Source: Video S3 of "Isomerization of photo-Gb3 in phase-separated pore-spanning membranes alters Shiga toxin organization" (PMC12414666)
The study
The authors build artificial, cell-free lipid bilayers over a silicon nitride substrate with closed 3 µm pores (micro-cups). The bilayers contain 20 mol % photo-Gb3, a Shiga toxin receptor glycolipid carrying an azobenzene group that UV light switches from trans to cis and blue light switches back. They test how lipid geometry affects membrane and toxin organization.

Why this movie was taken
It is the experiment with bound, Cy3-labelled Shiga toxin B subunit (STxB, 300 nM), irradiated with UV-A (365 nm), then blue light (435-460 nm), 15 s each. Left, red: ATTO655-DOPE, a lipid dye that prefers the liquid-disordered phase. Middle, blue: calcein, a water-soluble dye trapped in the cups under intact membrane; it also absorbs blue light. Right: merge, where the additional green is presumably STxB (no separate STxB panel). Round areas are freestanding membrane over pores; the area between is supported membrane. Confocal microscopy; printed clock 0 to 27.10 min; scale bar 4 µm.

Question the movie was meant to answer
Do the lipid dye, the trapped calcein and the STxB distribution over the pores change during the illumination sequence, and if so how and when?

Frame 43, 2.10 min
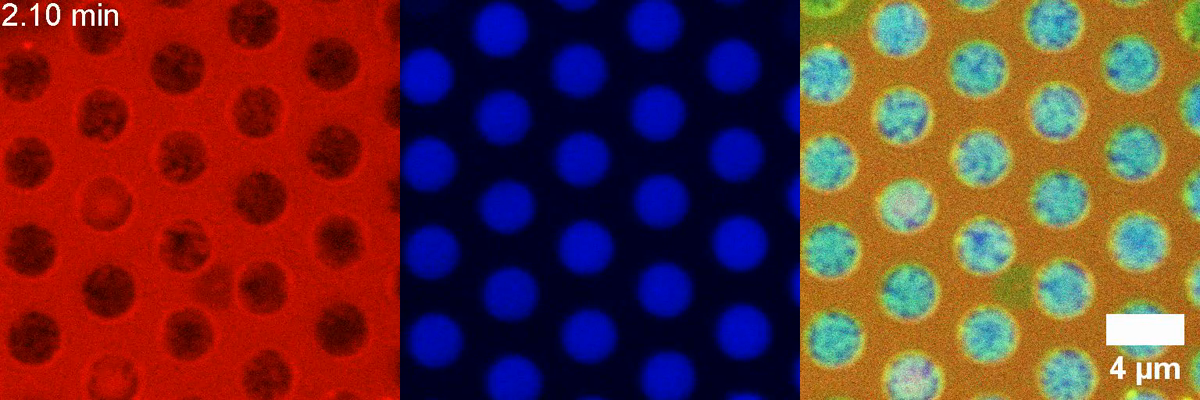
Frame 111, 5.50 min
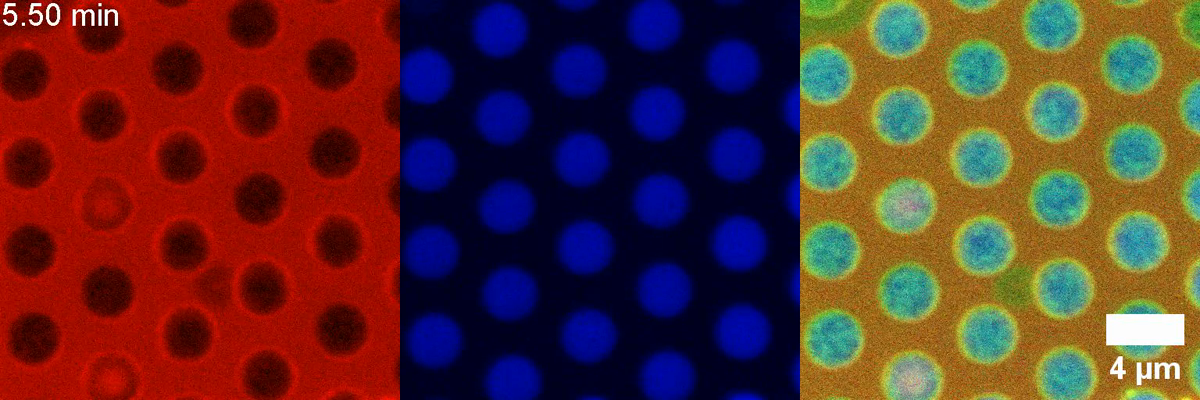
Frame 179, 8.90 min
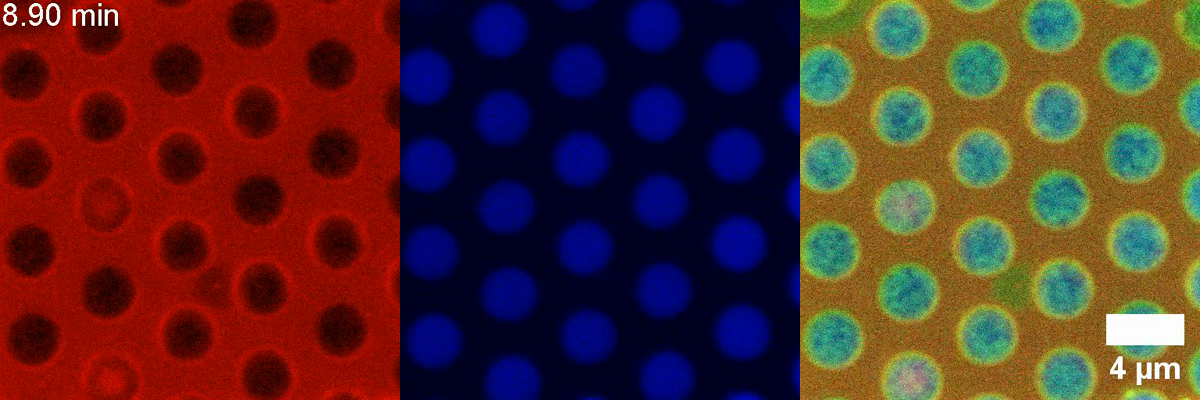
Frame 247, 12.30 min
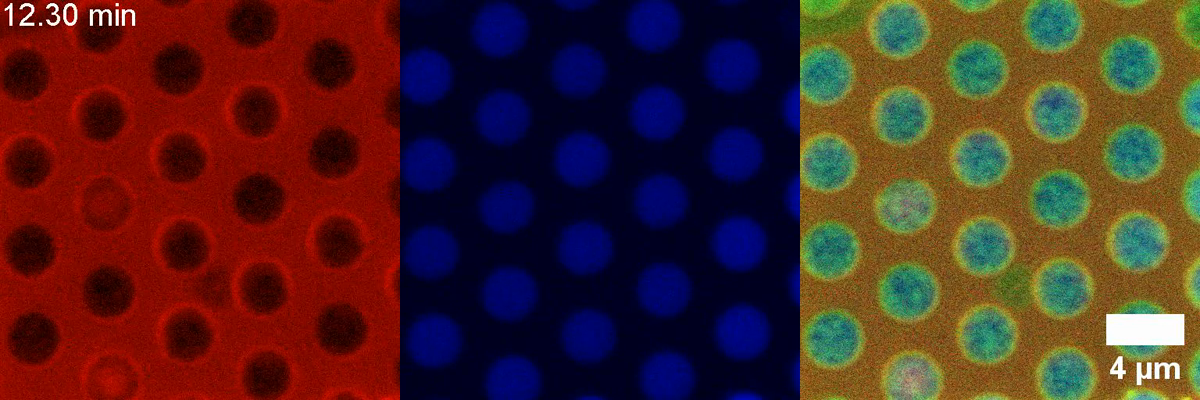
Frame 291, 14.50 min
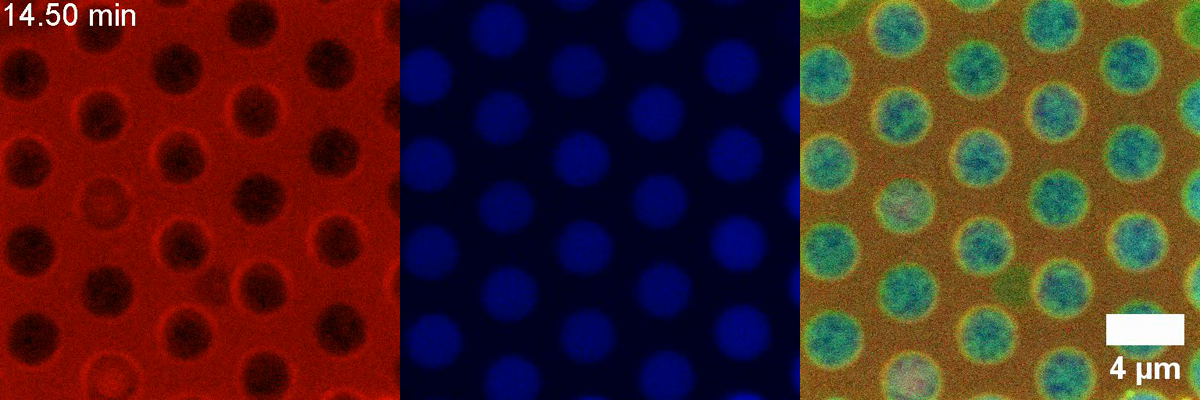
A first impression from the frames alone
One UV-A pulse turns an even toxin layer into a lasting fluctuating state that blue light does not reverse. Frames: STxB is even over the pores until 2.00 min, patchy from 2.05 min, and still patchy at 27.10 min. The lipid dye recovers in under a minute, and the blue pulse (14.55-14.60 min) brings back no evenness; contrast afterwards is at least as high as before. Knowledge: blue light should return most azobenzene to trans, and STxB is multivalent. Inference: the toxin layer may have memory. Bound pentamers may hold cis receptors, be locked in a new arrangement, or keep a residual cis fraction that is enough to prevent uniformity. The receptor isomer would then control when the change starts but not whether it reverses. Imaging light holding an isomer mixture, or photodamage, are competing explanations.

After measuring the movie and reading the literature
UV-patterned toxin layer stays patchy after blue light
In one filmed field, the toxin layer over all 15 measured free membranes turned from even to a shifting patchwork after a UV pulse and stayed so for 25 minutes despite a blue pulse meant to undo the switch; the source paper already reports this, and the cause is untested.

The controls that would settle the cause do not exist in this set: no toxin film with non-switchable receptor, none without UV at equal length, no cis measurement, no longer blue dose. The observation can be confirmed; the interpretation cannot be decided.

Seen. In 15 of 15 pores of one field the toxin layer is even before UV, breaks up in the first frame after it, smooths partly within half a minute, and is still patchy after blue and at 27 min. The zoomed video is a crop of the same experiment, so it is no repeat. It gives cleaner signal: with shot noise removed, relative amplitude goes 0.048, 0.103, 0.151 (before blue), 0.176 (after), about 0.21 at the end, while absolute amplitude falls all along. The growing contrast therefore means that the mean falls faster than the pattern, which bleaching, toxin loss and fading calcein bleed-through could all feed.

Blue light. Absolute amplitude (ratio 0.91, other boundaries 0.96+-0.06) and turnover (0.844 to 0.815, null sd 0.022) show no response beyond drift. Per-pore ratios scatter around one. The apparent step in relative contrast accompanies a one-frame drop in green as calcein bleaches.

Why. The protein-free film shows that the blue pulse can act on this lipid: dye patches drop as a step in 12 of 16 pores, and the film without photo-Gb3 has no UV rise. That leans toward a toxin-dependent cause, but from a different sample, and incomplete switching and photodamage stay open. The edge/core ratio of toxin rises after UV in 15 of 15 pores and blue does not reverse it. Against a simple move to the rim, edge signal never exceeds its pre-UV level. Unslowed turnover speaks against the paper's suggestion that lower lipid diffusion holds the pattern, though turnover is only a proxy.

Dye and toxin. In 15 of 15 pores the red pattern follows the green more steeply just after UV (median slope 0.30) than later (0.17). Bleed-through accounts for much of this; the excess may be real and would mean toxin does not simply avoid the dye-rich patches.

Paper. Fig. 4 and its caption, the text, and Figs S6-S7 report persistence after blue outright; S4C covers the calcein. The nearest outside paper that I opened, PMC2705791, proposes a toxin-made Gb3 phase but tests no reversal. Confirmed, already published by the authors, mechanism untested, low interest.

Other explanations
(1) Incomplete return to trans (calcein absorbs blue; toxin holds or shields cis receptor). For: the paper finds about 10% of lakes left after blue with toxin, none without. Against: the protein-free film also held calcein and responded (12/16). About 25%.

(2) Photodamage or an imaging-light effect. For: relative contrast keeps rising under scanning before and after blue alike; no toxin control excludes it. Against: CV flat in the 40 frames before UV, onset locked to UV, no UV rise in mmc2 lipid. About 25%, and likelier for the slow rise than for the onset.

(3) The paper's suggestion of higher order and slower lipid diffusion after blue. Against: pattern turnover did not slow (0.844 to 0.815, null sd 0.022). Turnover is only a proxy for lipid diffusion. About 10%.

(4) Noise or display artefact: <5% (15/15 pores, lag covariance, no saturation).

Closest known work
PMC12414666 (source, opened): the same finding, stated and discussed. Left over here: the time course (partial smoothing, then slow relative rise with falling absolute amplitude), unchanged turnover across blue, edge/core shift, and early toxin-dye co-variation.

PMC2705791 (opened, passages): nearest outside paper; STxB compacts Gb3 and is proposed to form a new STxB/Gb3 phase depending on the acyl chain. No switching or reversal test.

PMC8071800 (opened, passages): Gb3 chain saturation sets STxB cluster density; static.

Known only as cited in the source paper: Carter Ramirez et al., cholera toxin clusters 1 h after UV uncaging of ceramide (immobile); its ref. 22, immobile STxB clusters on photo-Gb3 supported bilayers. Abstracts only: PMC7115998 (photoswitchable lipids dissolve or reform domains in freestanding bilayers), PMC10350456 (azobenzene glycolipid monolayers).

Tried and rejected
Saturation, drift. mmc5 as a repeat. Contrast step at blue as a response. Net gain of toxin at the rim: not shown, edge signal stays below pre-UV. Red rise at blue as evidence of isomerisation: also in mmc2 without photo-Gb3. Late red patches as lasting lakes: slope equals the bleed-through-like level. A check gave no output and was redone in a check, whose support mask was empty; support values come from a check.

